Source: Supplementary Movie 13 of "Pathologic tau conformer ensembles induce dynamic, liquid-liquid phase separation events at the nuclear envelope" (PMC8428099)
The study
The authors add brain material containing misfolded tau ("seeds") to cultured human cells carrying a fluorescent tau reporter, and examine the physical state of the tau that gathers in the cells and its effects on them.

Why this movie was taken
It is one of several live recordings following the reporter after seeding. The cells are a clonal HEK293-derived line stably expressing the four-repeat domain of human tau, with two disease-linked mutations, fused to YFP (4RD-YFP). They were seeded with S1 brain fractions from aged TgTauP301L mice with neurological signs; the methods put live imaging at 6 days after seeding. One greyscale confocal panel; brightness reports tau-YFP, and the paper calls compact bright bodies tau inclusions. Z-stacks were collected, but whether this is one plane or a projection is not stated. One frame every 10 min for 8 h; the printed clock (hours:minutes) runs 00:00 to 08:00. Scale bar 10 µm. There is no unseeded control in this movie.

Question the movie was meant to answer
How do the tau-YFP bodies in living seeded cells behave over several hours, in position, shape, number and size?

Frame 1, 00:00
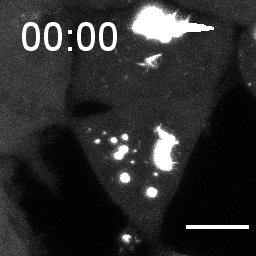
The two cells at the centre, pressed together along a faint seam, have already converted much of their tau reporter into dense inclusions, so the movie starts well into the response to seeding. Tau normally binds microtubules through its repeat domain, which is also the part that builds amyloid filaments. In this line that domain, made aggregation-prone by mutation and joined to YFP, stays diffuse unless misfolded seeds template its conversion, as in the study's control recording with non-transgenic brain.

At least two kinds of body are present. Irregular inclusions with spiky edges, one about 9 µm long in the upper cell and a curved one in the lower cell, suggest bundled fibrillar tau, as does a small body with splayed, needle-like arms near the first. In a related tau-repeat YFP line, visible inclusions were fibrillar amyloid (PMC11753436). The lower cell also holds round bodies up to nearly 2 µm across, two of them touching. These have the outline of droplets, though compact solid aggregates or tau enclosed in vesicles could look the same. Saturation makes the sizes approximate, and the largest inclusion's long, stepped point is probably a detector artefact.

The remaining diffuse tau is dimmer than in the neighbour to the left, probably because inclusions have drawn down the soluble pool, although expression could differ. The nuclei are not outlined, so I can't tell which bodies are cytoplasmic or nuclear. The coming hours test whether bodies fuse and relax like liquids, or keep their shapes, grow, move or disappear.

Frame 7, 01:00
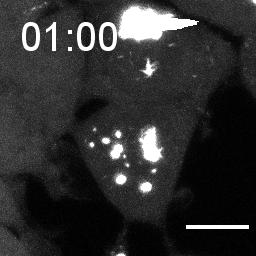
Over this hour the lower cell's tau bodies move and turn but do not behave like freely flowing drops. The two touching round bodies are almost separated by a cleft at 00:20, foreshorten into one outline around 00:40 to 00:50, yet are two-lobed and longer again at 01:00, so they overlapped as they tilted rather than fused. Liquid drops this small would usually merge and round up within minutes; slow, gel-like or membrane-enclosed tau remains possible. The other larger round bodies persist, roughly keeping their arrangement.

The irregular inclusion beside them swings and shows fine strands and an open loop before looking compact again, as expected of a fibrillar bundle turning through focus, though remodelling could contribute. In the upper cell the needle-armed body also reorients, still spiky.

The seam between the two cells sharpens as they reshape. The lower cell's tapering end has shortened and blunted, so cell movement probably carries its inclusions along.

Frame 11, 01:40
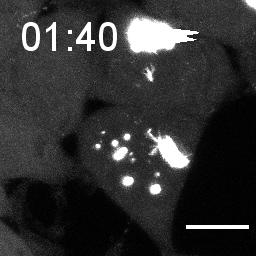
The irregular inclusion in the lower cell turns like a stiff, frayed bundle while most round tau bodies barely change. It pivots by roughly 35°, nearly all of it between 01:20 and 01:30, and shifts toward the cell margin by about 3 µm, twice as far as its round neighbours, so cell drift alone cannot explain it. Cytoskeletal forces or cytoplasmic flow probably push it. Strands stay visible at its inner end from 01:10, one hooked at 01:30 and straighter at 01:40, which supports flexible filament bundles; whether they are growing, splaying or turning into view is unresolved.

The touching round pair is clearly two-lobed at 01:10 and 01:20, shallower at 01:30, and a smoother oval at 01:40. It is still about 2.6 µm long, so unlike at 00:50 it has not simply tilted out of the plane. Slow merging may be starting, although saturation could hide a narrow cleft and it has not rounded up. The other larger round bodies neither fuse nor clearly grow.

In the upper cell, the needle-armed body shows about a quarter less visible area, through tilt, defocus or real loss. The lower cell's blunted end extends again, so that retraction was temporary.

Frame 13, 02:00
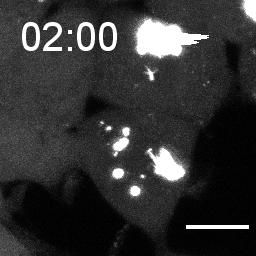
The lower cell's interior appears to circulate, carrying its tau bodies around. First they shift together, much as the adjacent cell edge does; then, between 01:50 and 02:00, the irregular inclusion moves down one side while the lowest round body crosses the cell and the small ones opposite move up, by roughly 2 to 3 µm. Cytoskeletal forces or cell-shape change probably drive this; with unlabelled tracking, I infer identities from arrangement.

The touching round pair stays without its former cleft. It is a smooth oval at 01:50 and a capsule with at most faint waists at 02:00, still about 2.7 µm long and 1.5 µm wide. Filling of the neck before any shortening is what slow merging of very viscous or gel-like bodies would look like, though saturation could contribute. Two separate round bodies beside it are replaced by one slightly lengthened body; overlap, loss from focus or contact could explain this, so I wouldn't count it as fusion. The two tiny specks beside the pair also give way to one at its end.

The irregular inclusion broadens into a notched fan, then narrows, while its knob-tipped strand persists. A turning, flattened fibril bundle explains that better than flow, though some splaying is possible. The needle-armed body stays spiky.

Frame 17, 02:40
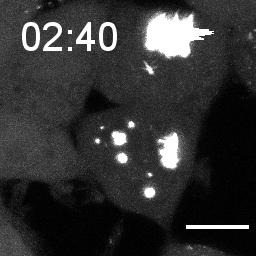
The lower cell's round tau bodies keep meeting, and most contacts prove reversible. By 02:20 two distinct round bodies lie beside the elongated pair again, so the single lengthened body at 02:00 was overlap, not fusion. Two smaller bodies likewise stack at 02:20 and separate by 02:30. The pair itself is different: it shows no cleft through 02:30 and shortens slightly, to about 2.4 µm, so the two may be slowly becoming one. By 02:40 a round body has drawn up to it, making a compact but lobed cluster; contact or overlap would look alike. The two largest isolated round bodies drift from about 4 to 7 µm apart without obvious growth, so movement inside the cell reshuffles them while its tapered end blunts again.

The irregular inclusion turns further and narrows, and its strand looks shorter, probably tilting out of view. The largest inclusion gains pointed projections on one edge from 02:20, consistent with fibril bundles rotating into view or growing. Its long, stepped point keeps one direction while the rest changes, as expected of a detector artefact.

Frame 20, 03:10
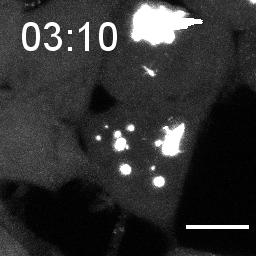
The lower cell's lobed cluster loosens: by 03:10 a smaller round tau body stands distinct at its edge, still touching or nearly touching a larger one, so their contact at 02:40 was at least partly reversible. The larger member is what was the touching pair, and it is now a single short oval about 2.2 by 1.8 µm. Each original lobe was only about 1.4 µm across, so an unmerged pair turned end-on should look smaller than this. Slow merging therefore fits better, although saturation makes the widths approximate.

A tiny satellite sits against it at 02:50, stands about 2 µm from the cluster's centre at 03:00 and touches again at 03:10. It may be a speck already seen beside the pair. The two large isolated bodies draw from about 7 back to 5.5 µm apart at similar size, showing motion without obvious growth.

The irregular inclusion tilts toward the cell margin and shows prongs, a round knob at its inner edge and faint specks beyond its tip. Turning fibril bundles explain this best; shedding of fragments is possible but unproven.

In the upper cell, the largest inclusion shifts about 2 µm away from the needle-armed body, which turns but keeps its spikes. The former's toothed edge smooths, favouring rotation over steady fibril growth there.

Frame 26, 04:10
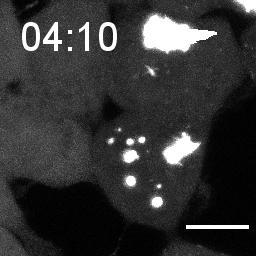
The lower cell keeps the same set of round tau bodies for another hour, while its larger one continues to change from an elongated pair into a compact body. It is a smooth oval about 2.3 µm long at 03:30 to 03:40, shorter and wider than the 2.7 by 1.5 µm pair at 02:00. At 03:50 it looks nearly round at about 1.8 to 1.9 µm, then slightly oval again. Tilt probably causes the quick change, but turning alone would leave a width near one original lobe, about 1.4 µm. Slow, incomplete coalescence therefore explains the trend better. Other contacts are reversible: the smaller round body leaves it by 03:30, overlaps it at 03:40 and stands clear at 03:50. The satellite separates by 03:50, then probably lies against the larger body, making the bulge at 04:10.

The irregular inclusion broadens into a pronged fan at 03:30, narrows by 03:50 and then tilts toward the cell margin. Such quick, reversible change favours a flattened fibril bundle turning over growth, and no fragments accumulate beside it, weakening the shedding idea.

Both cells shift, fastest after 04:00, and the lower cell's tapered end rounds out, so cell movement probably carries many bodies. The largest inclusion nonetheless closes on the nearly stationary needle-armed body, which dims by about a third over the hour, through defocus or loss.

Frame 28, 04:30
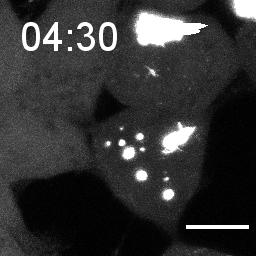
The small satellite of tau detaches from the lower cell's larger round body within ten minutes, so their contact was reversible. The bulge seen at 04:10 is gone by 04:20, when a separate spot stands beside the body, and it stays clear at 04:30. This supports my reading of a satellite resting on or overlapping the body rather than fusing into it. The body itself is nearly round, about 2.0 by 1.75 µm, continuing its slow rounding; a little residual length or tilt remains.

The two large isolated bodies and the small one near them travel together, about 2 µm with little change in spacing, while members of the cluster shift differently. Intracellular flow or cell-shape change probably carries them as regional groups.

The irregular inclusion narrows and shows fine strands along its inner edge by 04:30, consistent with a frayed fibril bundle turning, though splaying remains possible.

In the upper cell, the largest inclusion moves away from the nearly stationary needle-armed body, reversing its earlier approach. The gap between the adjoining cells widens, so they are still reshaping.

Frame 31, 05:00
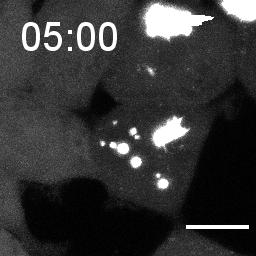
The round tau bodies in the lower cell are pressed closer together yet keep separate outlines, so a new contact does not fuse within this half hour. One smaller body meets the larger round body by 04:40 and pivots partway around it, remaining distinct for at least 20 minutes. The larger body, formerly the elongated pair, stays round at about 1.9 by 1.8 µm in each frame from 04:40 to 05:00, so a passing end-on view no longer explains its shape well. Between 04:50 and 05:00 the satellite that had detached from it comes up against a different round body, while another small one reaches the lowest. Such partner switching fits viscous, gel-like tau, or solid bodies that stick weakly, better than freely merging droplets, though some contacts may be overlap in depth.

The lower cell's tapered end blunts again as the two large isolated bodies move about 2 µm inward, so cell shortening probably helps gather the bodies.

The irregular inclusion opens from a narrow, frayed bundle into a notched fan, another reversible change that favours turning over growth. In the upper cell, the largest inclusion keeps moving away from the needle-armed body, whose blurred spikes at 05:00 probably reflect defocus rather than dissolution.

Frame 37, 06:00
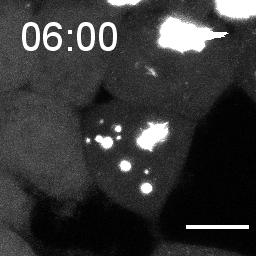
The lower cell's smaller and larger round tau bodies now stay together for about 80 minutes, counting from 04:40, yet the pair remains two-lobed and about 3 µm long. This argues strongly against freely flowing droplets; gel-like tau, or solid or membrane-enclosed bodies that stick on contact, fit better. The larger member stays nearly round throughout, as expected if the earlier pair has become one body. Other contacts loosen: the satellite parts from its newer partner, and the small body near the lowest one draws close again at 05:20, then moves to about 2.5 µm away. The larger body and its isolated neighbour also spread from about 3 to 4.7 µm apart, mostly between 05:20 and 05:40, as the cell shifts and tapers again, so its reshaping probably disperses what it had crowded.

The irregular inclusion narrows, then broadens with a toothed edge by 06:00, again favouring a turning fibril bundle.

In the upper cell, the needle-armed body's spikes return by 05:20, supporting defocus rather than dissolution at 05:00, before dimming again. The largest inclusion reverses toward it after 05:40.

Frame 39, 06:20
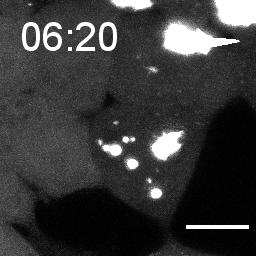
The lower cell continues to rearrange its tau bodies without merging them. The attached smaller and larger round bodies, now together for about 100 minutes, tilt slightly and keep a visible waist at 06:20. It looks shallower than at 06:00, but rotation, blur or saturation could explain that, so I wouldn't call it relaxation into one drop.

Much of the lower cell's contents shifts by about 1.5 µm, as does the gap between the cells, so cell movement probably carries them. Some motion is local: the larger round body and its isolated neighbour close from about 4.6 to 3.5 µm, while that neighbour and the lowest body spread from about 4.9 to 6 µm. The satellite swings around another small body by roughly 90°, coming closer yet remaining distinct.

The irregular inclusion shows a knob on its lower edge at 06:10 that is gone by 06:20, while its far end becomes notched. A turning bundle of fibrils explains this without detachment, since no comparably bright fragment appears beside it. In the upper cell, the needle-armed body also reorients.

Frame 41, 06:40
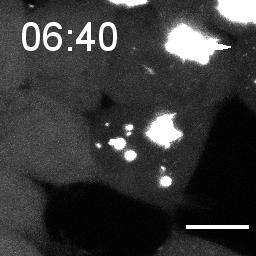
The lower cell's tapered end draws in and carries its tau bodies with it. The lowest round body and the irregular inclusion both move inward by about 2.4 µm, mostly before 06:30, while the gap between the cells hardly shifts, so this is local reshaping more than whole-cell drift. A short protrusion at the cell's edge at 06:30 is gone by 06:40, showing an active margin.

The attached pair of round tau bodies begins to draw together. After two hours of contact it keeps a side lobe, but its length falls from about 3.2 to 2.8 µm and the cleft becomes shallower, as at the start of slow merging; tilt could also shorten it. Other bodies stay apart. The satellite and its small partner share one oval outline at 06:30 but stand apart at 06:40, turned roughly 90°, so they overlapped or briefly touched. The larger round body and its isolated neighbour close from 3.5 to about 2.7 µm yet stay separate, and a small body at the pair's end moves clear.

The irregular inclusion narrows, then opens into a pronged star, and a knob reappears on its lower edge, which supports a turning fibril bundle over shedding. The needle-armed body thins to a faint streak, probably through tilt or defocus.

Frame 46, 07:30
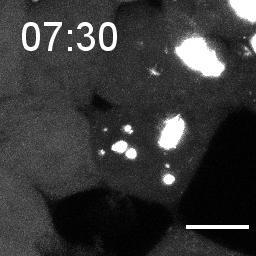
The lower cell's attached pair of round tau bodies appears to be merging slowly. By 07:10 to 07:30, nearly three hours after contact, its waist has largely filled, leaving a tapered nub at one end, and its length has dropped to about 2.5 µm from about 3 µm at 06:00. Its width is also slightly greater, which tilt alone would not produce, though saturation limits the measurement. Meanwhile the larger end comes against the isolated neighbour. Their centres close from about 2.8 to 2.1 µm, and from 07:10 to 07:30 they touch or nearly touch with a cleft between them, so this newer contact has not coalesced. The satellite repeatedly drops from view and reappears beside its partner, so overlap or defocus explains its absences.

The irregular inclusion passes from notched fan through a two-pronged form to a narrow, blunter rod, changing fastest between 07:10 and 07:20. That is too quick for likely disassembly and fits a flattened fibril bundle turning edge-on.

In the upper cell, the needle-armed body regains its spikes, supporting tilt or defocus at 06:40. The largest inclusion turns obliquely and smooths; its point, always in one direction, shrinks away, consistent with the suspected detector artefact.

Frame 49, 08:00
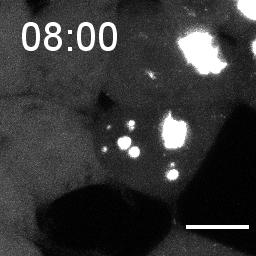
The lower cell's attached pair of round tau bodies ends the movie as one nearly round body, about 2.2 by 2.0 µm. It shortened gradually from about 3 µm at 06:00, and its narrowest width now exceeds the 1.8 µm of its larger member before merging. An end-on turn that merely hid the small partner would not widen it, so slow coalescence over more than three hours is the better reading. The isolated neighbour stays touching but separate, its centre about 2.1 µm away and a cleft clear again at 08:00 after their outlines blurred together. The satellite vanishes, then returns beside its partner. Most bodies shift together by about 1 µm, so the cell probably carries them.

The irregular inclusion broadens again from a rod into a notched block with a fine spike, supporting a turning fibril bundle. The largest inclusion broadens and becomes toothed. The needle-armed body dims and partly recovers, remaining much fainter than at the start; sinking out of focus or partial loss would look alike.

Over eight hours the round bodies make many reversible contacts, but two pairs most likely merge, each over hours. That favours very viscous, gel-like tau in the round bodies and stiffer fibrillar tau in the irregular ones, with no proven fragmentation or sustained growth.

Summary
Soluble tau-YFP normally fills the cell, and misfolded seeds can template its conversion into amyloid filaments. By 00:00, two neighbouring cells already hold dense inclusions over a remaining diffuse pool, so the movie shows established inclusions, not their formation. The upper cell holds a large irregular inclusion and a small needle-armed one. The lower cell holds round bodies beside another irregular inclusion. Spikes, strands and reversible changes of outline suggest that the irregular inclusions are stiff fibril bundles turning in the cytoplasm, for example narrow at 04:30, broad at 06:20 and blocky at 08:00.

Cell reshaping and probably cytoskeletal forces reshuffle the round bodies, which repeatedly touch, overlap and part; a satellite detaches from a larger body by 04:20. Two contacts go further. The first touching pair, 2.8 µm long with a cleft, loses the cleft by about 01:50, shortens after 02:30 and is a round body of about 1.8 µm from 04:40. A smaller body joins it at 04:40, stays two-lobed at 06:20, and is absorbed into one nearly round body by 08:00. Both cells survive and keep moving throughout.

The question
The movie answers most of it. Position clearly changes: bodies shift by micrometres, in groups or individually. The irregular inclusions change outline reversibly, best explained by rotation, while the isolated round bodies stay round. Isolated bodies show no clear growth: any increase in diameter is within about 10%, small enough to be focus or brightness. No inclusion visibly fragments. The needle-armed one fades to about a third of its starting signal or less, with a partial recovery near 05:30, so defocus or partial loss is unresolved.

Number falls among the larger round bodies, from six at 00:00 to four at 08:00, which the two mergers account for. Merging is slow and most contacts are reversible; two bodies still touch separately at 08:00. Very viscous or gel-like tau fits the round bodies best. Saturation and uncertain depth keep this short of proof.

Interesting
The round bodies probably coalesce over hours. End-on rotation of an unmerged pair should show one lobe, about 1.4 µm wide, but the rounded body is 1.8 µm, close to the size expected from joining two lobes. After the third joins, the narrowest width rises to 2.0 µm. In another recording from this study, of ES1 cells, two round bodies of similar size shorten from 3.6 to 2.3 µm within about 16 minutes of touching, roughly ten times faster. My confidence in merging is moderate to high, and low as to why the speeds differ. Unsaturated fast z-stacks and photobleaching within bodies would test it.

Round and fibrillar-looking inclusions share the lower cell. They could be different tau conformers, maturation stages or compartments. In that ES1 recording the round bodies lie inside tau-lined rims, probably nuclear envelopes, with an irregular inclusion outside. The round group here might likewise be nuclear, but no rim is visible. I am confident of the two shapes, not of the cause. A nuclear marker, amyloid dyes and correlative electron microscopy would distinguish these.

The needle-armed inclusion stays within about 1.5 µm of one place from 02:00 to 08:00, while the largest inclusion travels several micrometres. It may be tethered to the cytoskeleton or another structure. I am fairly sure of the difference and unsure of tethering. Microtubule markers, with brief microtubule or actin disruption, would test this.

